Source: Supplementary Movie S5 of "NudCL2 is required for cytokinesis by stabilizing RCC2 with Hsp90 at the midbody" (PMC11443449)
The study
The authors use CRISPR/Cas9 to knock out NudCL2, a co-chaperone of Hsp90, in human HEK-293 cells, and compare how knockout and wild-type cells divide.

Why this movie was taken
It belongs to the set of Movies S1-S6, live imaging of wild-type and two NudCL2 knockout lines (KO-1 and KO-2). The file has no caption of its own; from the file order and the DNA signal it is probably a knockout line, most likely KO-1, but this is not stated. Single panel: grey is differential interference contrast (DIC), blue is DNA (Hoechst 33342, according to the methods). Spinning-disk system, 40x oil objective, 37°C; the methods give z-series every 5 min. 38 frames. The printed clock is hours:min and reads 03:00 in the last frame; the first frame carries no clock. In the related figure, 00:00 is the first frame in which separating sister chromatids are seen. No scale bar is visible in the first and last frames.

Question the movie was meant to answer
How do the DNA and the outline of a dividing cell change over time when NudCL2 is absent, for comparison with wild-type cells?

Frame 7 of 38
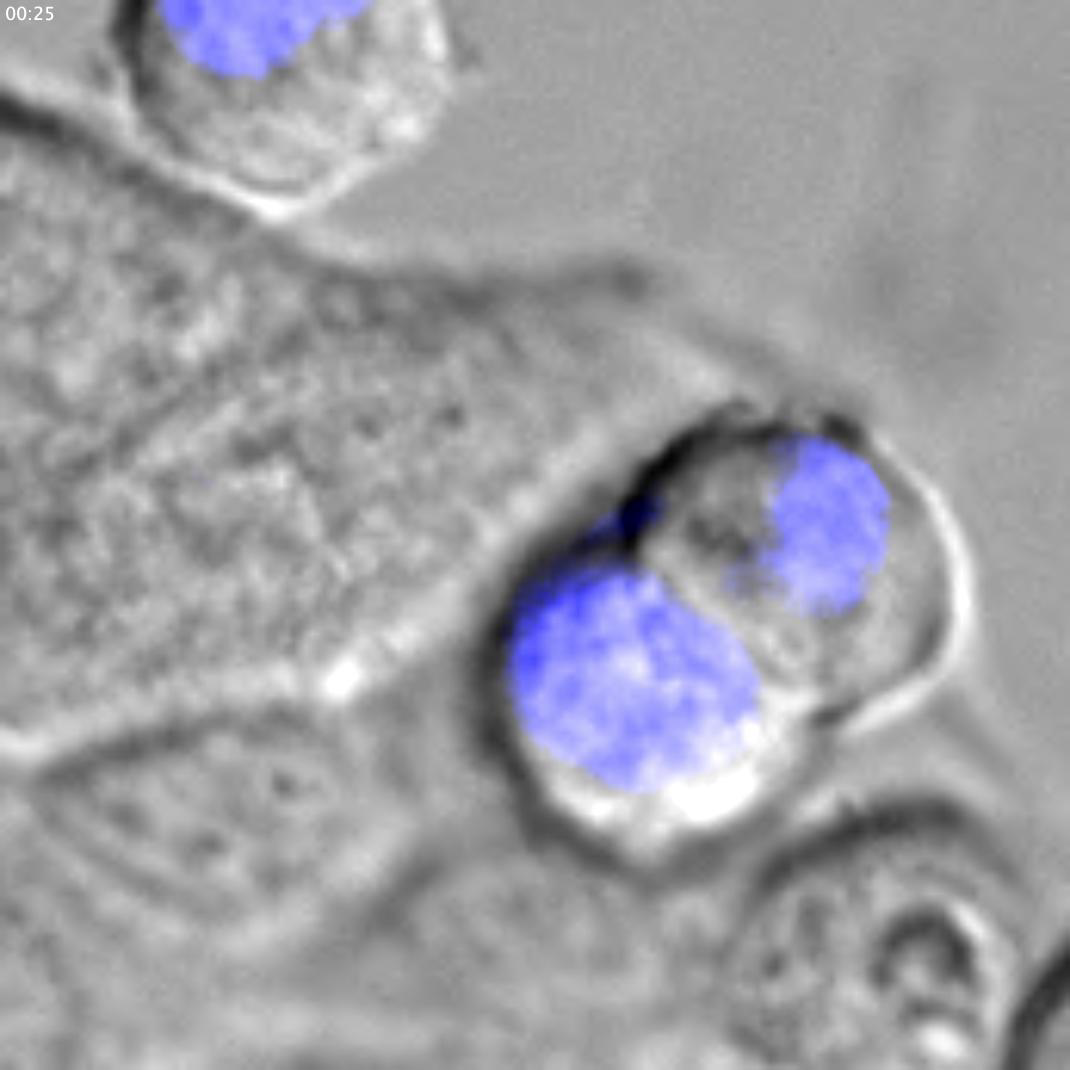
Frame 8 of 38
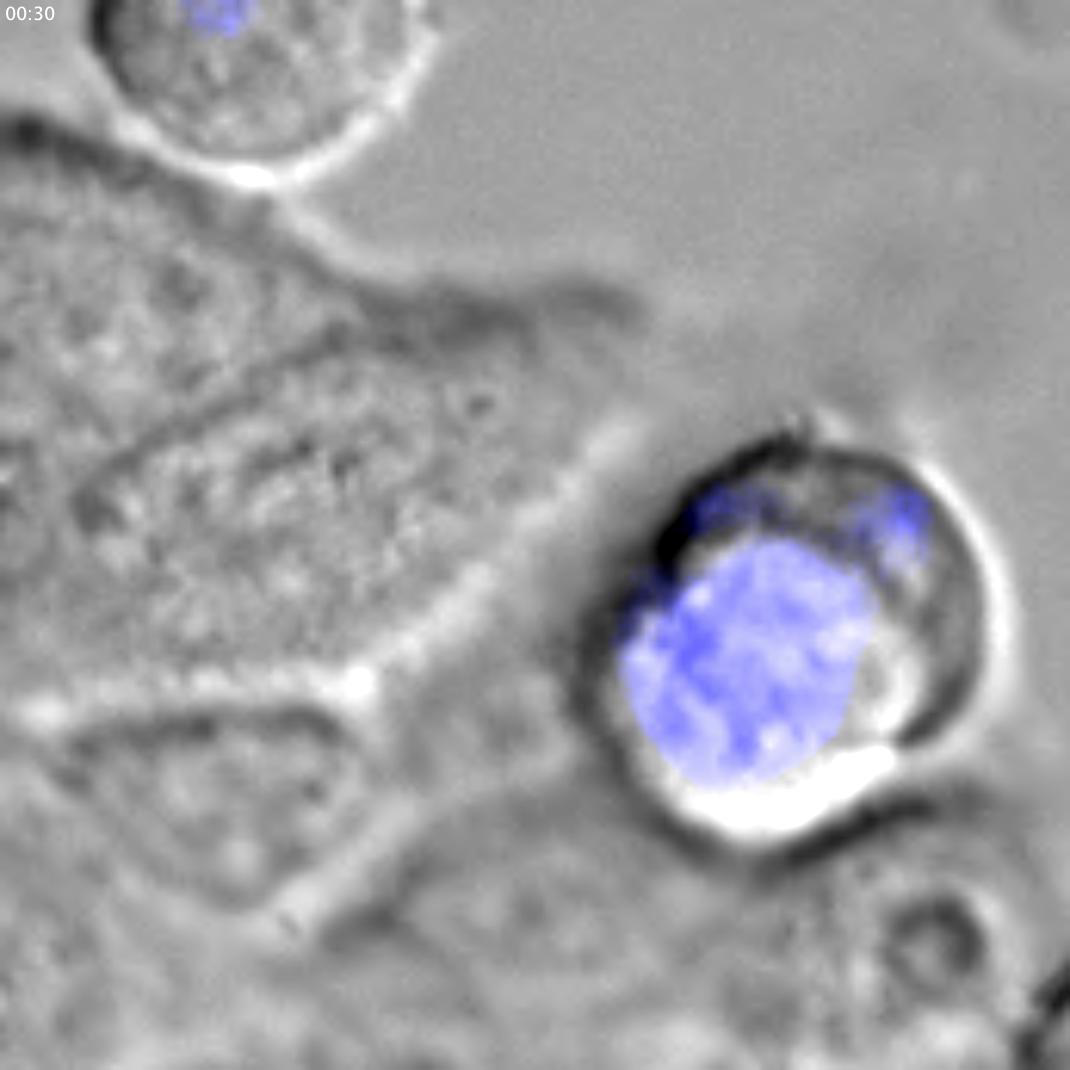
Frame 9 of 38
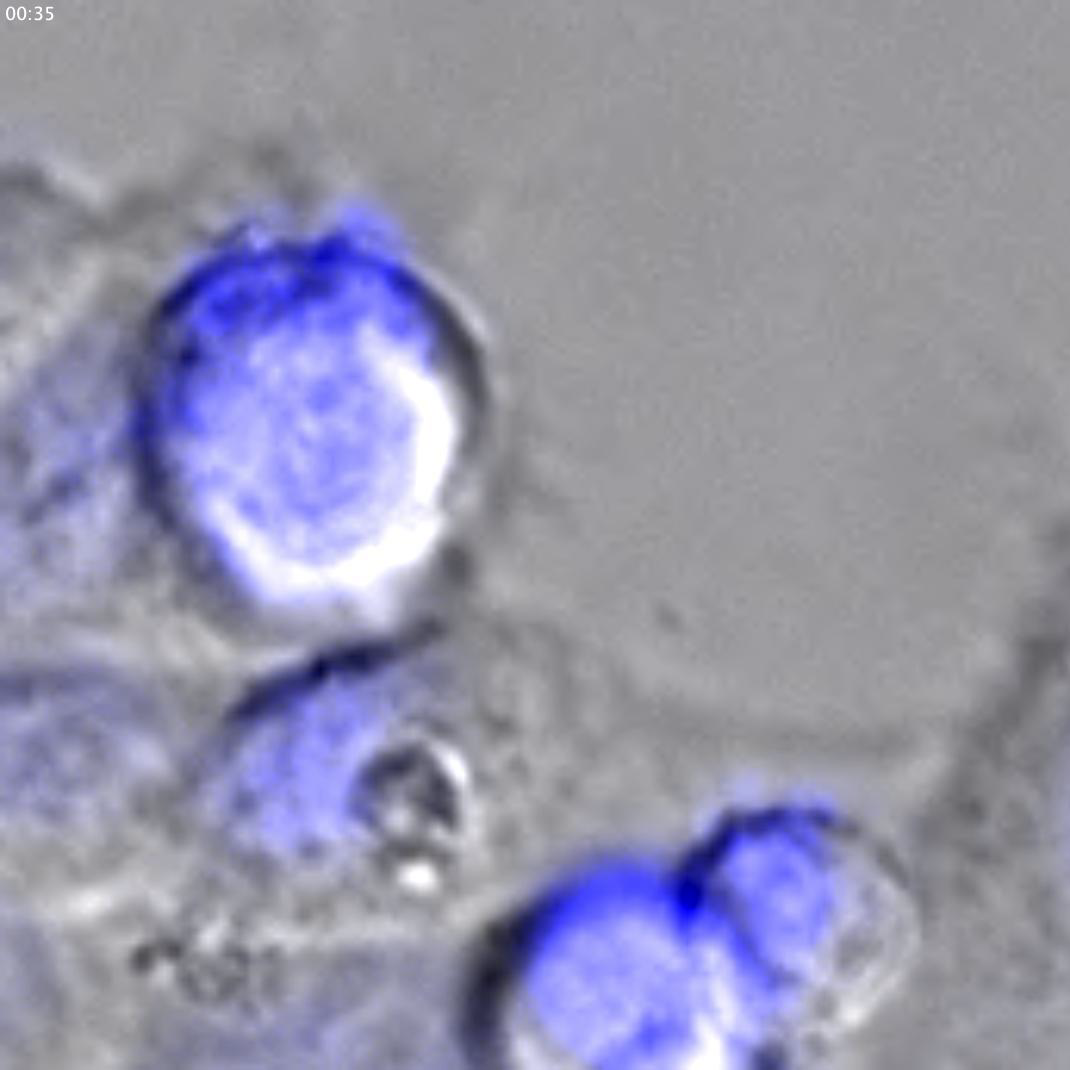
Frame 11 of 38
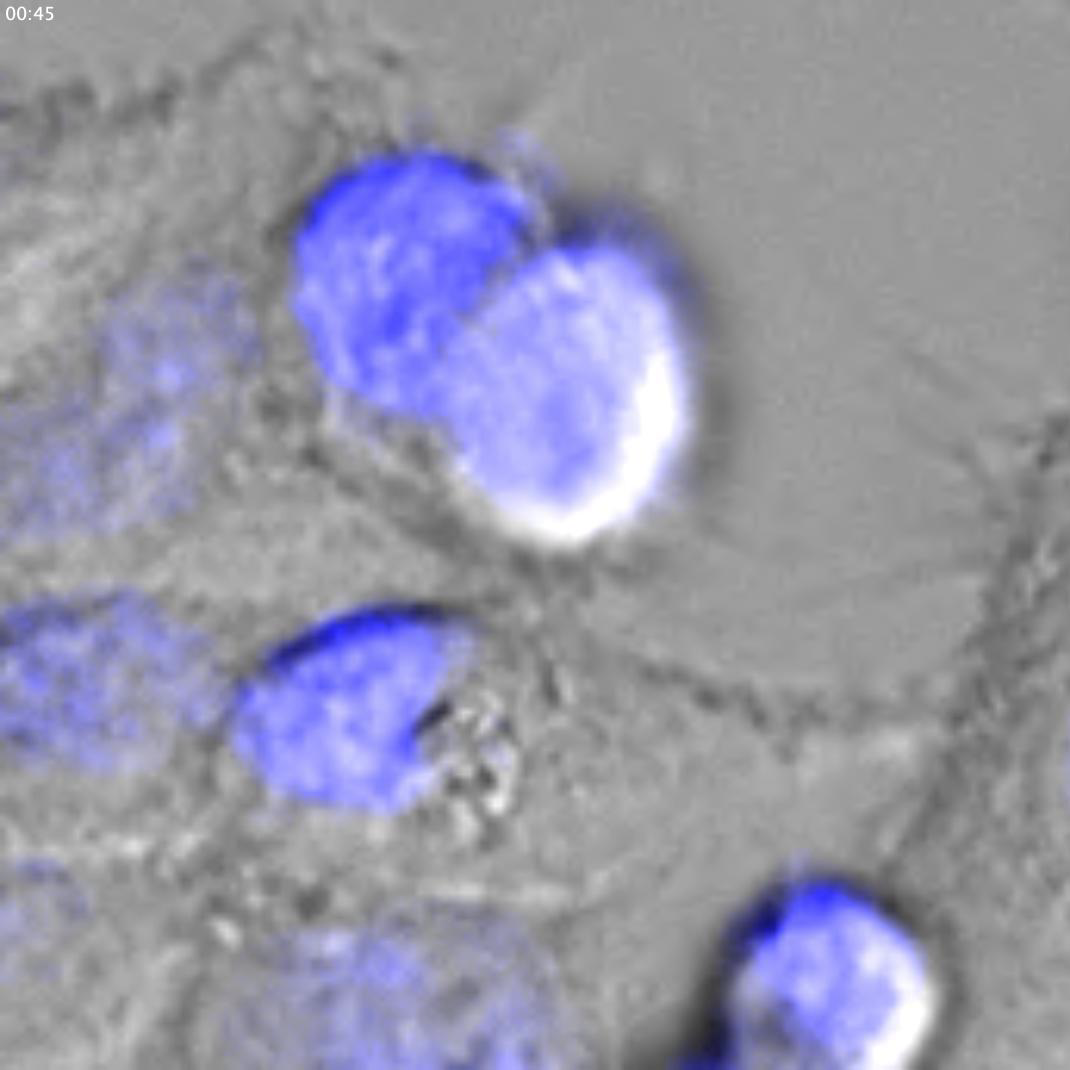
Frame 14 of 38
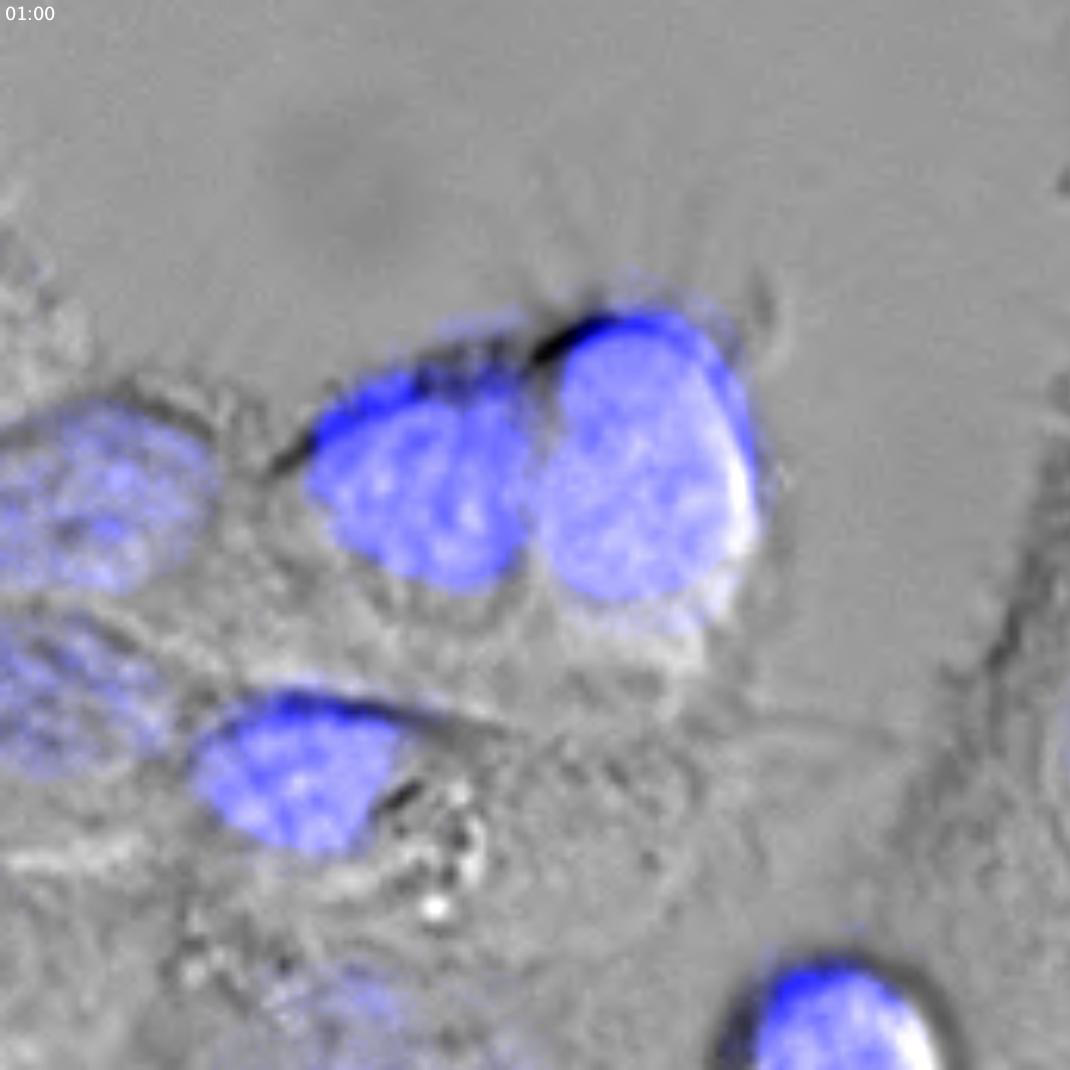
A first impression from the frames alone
A deep, nearly closed furrow is followed by loss of the division between daughters, leaving two nuclei in what looks like one cytoplasm. Seen: the cortex furrows deeply from both sides by 00:05-00:15. The pair then shortens and overlaps (00:30-00:35) and reappears as two lobes with a sharp line (00:45). By about 01:10-01:30 it has one nearly continuous margin around two nuclei, which stay paired to 03:00. Inference: the late step (anchoring the furrow at the midbody, or abscission) fails, while ring assembly and ingression work. Known: furrow regression can follow ring or midbody anchoring defects or trapped chromatin, and NudCL2 is reported to stabilise myosin-9. The unusual point is that regression would occur through a stage where the daughters lie over one another. Genotype is not printed, and overlapping separate daughters remain possible.

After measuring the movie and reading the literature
Knockout daughters nearly separate, then rejoin around two nuclei
In one human cell lacking NudCL2, division pinches the cell almost in two but the halves come back together and end with two nuclei side by side, probably the failed division that the source paper already reports using this same cell.

When an animal cell divides, a furrow pinches it until a thin bridge with a midbody remains. If the furrow then relaxes, one cell keeps both nuclei. The first reader inferred that here. The decisive test, whether the nuclei share a cytoplasm, cannot be run: there is no membrane or cytoplasm marker, and my line detector failed on the real early interface.

What is seen, in this one cell, fits the idea. The upper notch is 90-97 px deep at 00:05-00:10 and 25 px by 00:25. Two lobes are again plain at 00:50-00:55, and the margin is almost straight at 01:30-02:05 (3-19 px). The DNA masses reach 299 px apart at 00:15, return to 206 px at 00:30, overlap, and remain about one nuclear diameter apart to 03:00. The view jumps at frames 9 and 20, but neighbouring landmarks match across frame 9.

Some evidence points the other way. Thin paired lines run between the nuclei at 01:40-02:10. A lobe bulges again from 02:15, and the notch values rise, although the last ones are unreliable. Separate daughters pressed together therefore keep about 22%.

Across knockout movies, nuclei end paired in 4 of 4 including this one, but the dividing line is convincingly lost only in S2. S3 still has a sharp line at 01:50, and S6 changes across a jump of view. In 0 of 2 wild-type movies do the nuclei end paired. S4 reaches 569 px with a visible bridge, though its daughters also touch until about 01:45; S1 keeps a long bridge. These are chosen examples and give no frequencies.

The stage with one half over the other occurs in S5 and S3. Rounded cells rolling in depth would explain it; a separate mechanism is untested.

The paper settles novelty. Fig. S1B prints this cell as KO-1, including the stacked lobes and the end point. The text says about half of knockout cells complete ingression and then regress. Figures add population counts with wild type, rescue, HeLa knockouts, midbody disorganisation and an RCC2 model. That evidence, not this movie, supports a midbody-stage failure due to NudCL2 loss; this movie tests neither cause nor mechanism, and myosin-9 is untested. Similar late furrow retraction is discussed for septin, anillin and PI(4,5)P2 defects. The finding is ordinary and already reported.

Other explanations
(1) Two separate daughters pressed together or stacked: about 22%. FOR: paired lines between nuclei, lobe returning late, crowded field, no marker; S3 keeps a sharp line to 01:50. AGAINST: nearly straight common margin at 01:30-02:05; clear joining in S2.
(2) Wrong cell after the frame 9 or 20 jump: about 2%. FOR: jumps and display changes. AGAINST: landmarks match by eye, similar nuclear spacing.
(3) Incidental failure as in about 12% of wild type, or Hoechst phototoxicity. This concerns cause, not outcome, and is not excluded for one cell; in the population knockout failure is also high without dye (Fig. 1D).
(4) Trapped chromatin in the cleft: unlikely, blue in the gap about 0 at frames 3-7 on the shown plane, but small blue flecks lie beside the cleft and other planes are not shown.
(5) Low myosin-9: not tested here or in the source passages I read; deep ingression argues against a gross ring defect only.

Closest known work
Nearest, opened: PMC11443449 (the source). Same cell, same outcome, with counts, rescue and an RCC2/midbody mechanism. Left over as new: at most the stacked stage, which is already printed in Fig. S1B but not discussed in the passages read.
PMC12886786 (opened by keyword): PIPKIgamma loss in HeLa; discusses furrow instability, retraction and multinucleation with septin, anillin, PI(4,5)P2 and MgcRacGAP defects. Same kind of outcome, different genes.
PMC4830538 (opened by keyword): NudC depletion gives multinucleation, but with elongated bridges and reduced abscission rather than halves coming together.
PMC7360774 (opened by keyword): NudCL2 stabilises myosin-9 and LIS1 in migration; the cytokinesis keyword hit only its references.
PMC4510650 (abstract only): TD-60/RCC2 in prometaphase.

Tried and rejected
Line detector for a membrane between nuclei: failed its positive control. Joining-line profiles: variable gap, undecided. Notch tracking: works at 00:05-00:10 (90-97 px, visible furrow) but unreliable at frames 12, 17-19, 28, 36, 38. Frame-to-frame correlation: low throughout (0.40-0.80) because the crop follows the cell, so it cannot certify continuity. Watershed split failed at frames 9, 10 and 28 and is unreliable at 8 and 11. Literature search for stacked daughters in failed cytokinesis: nothing matching among titles and openings.

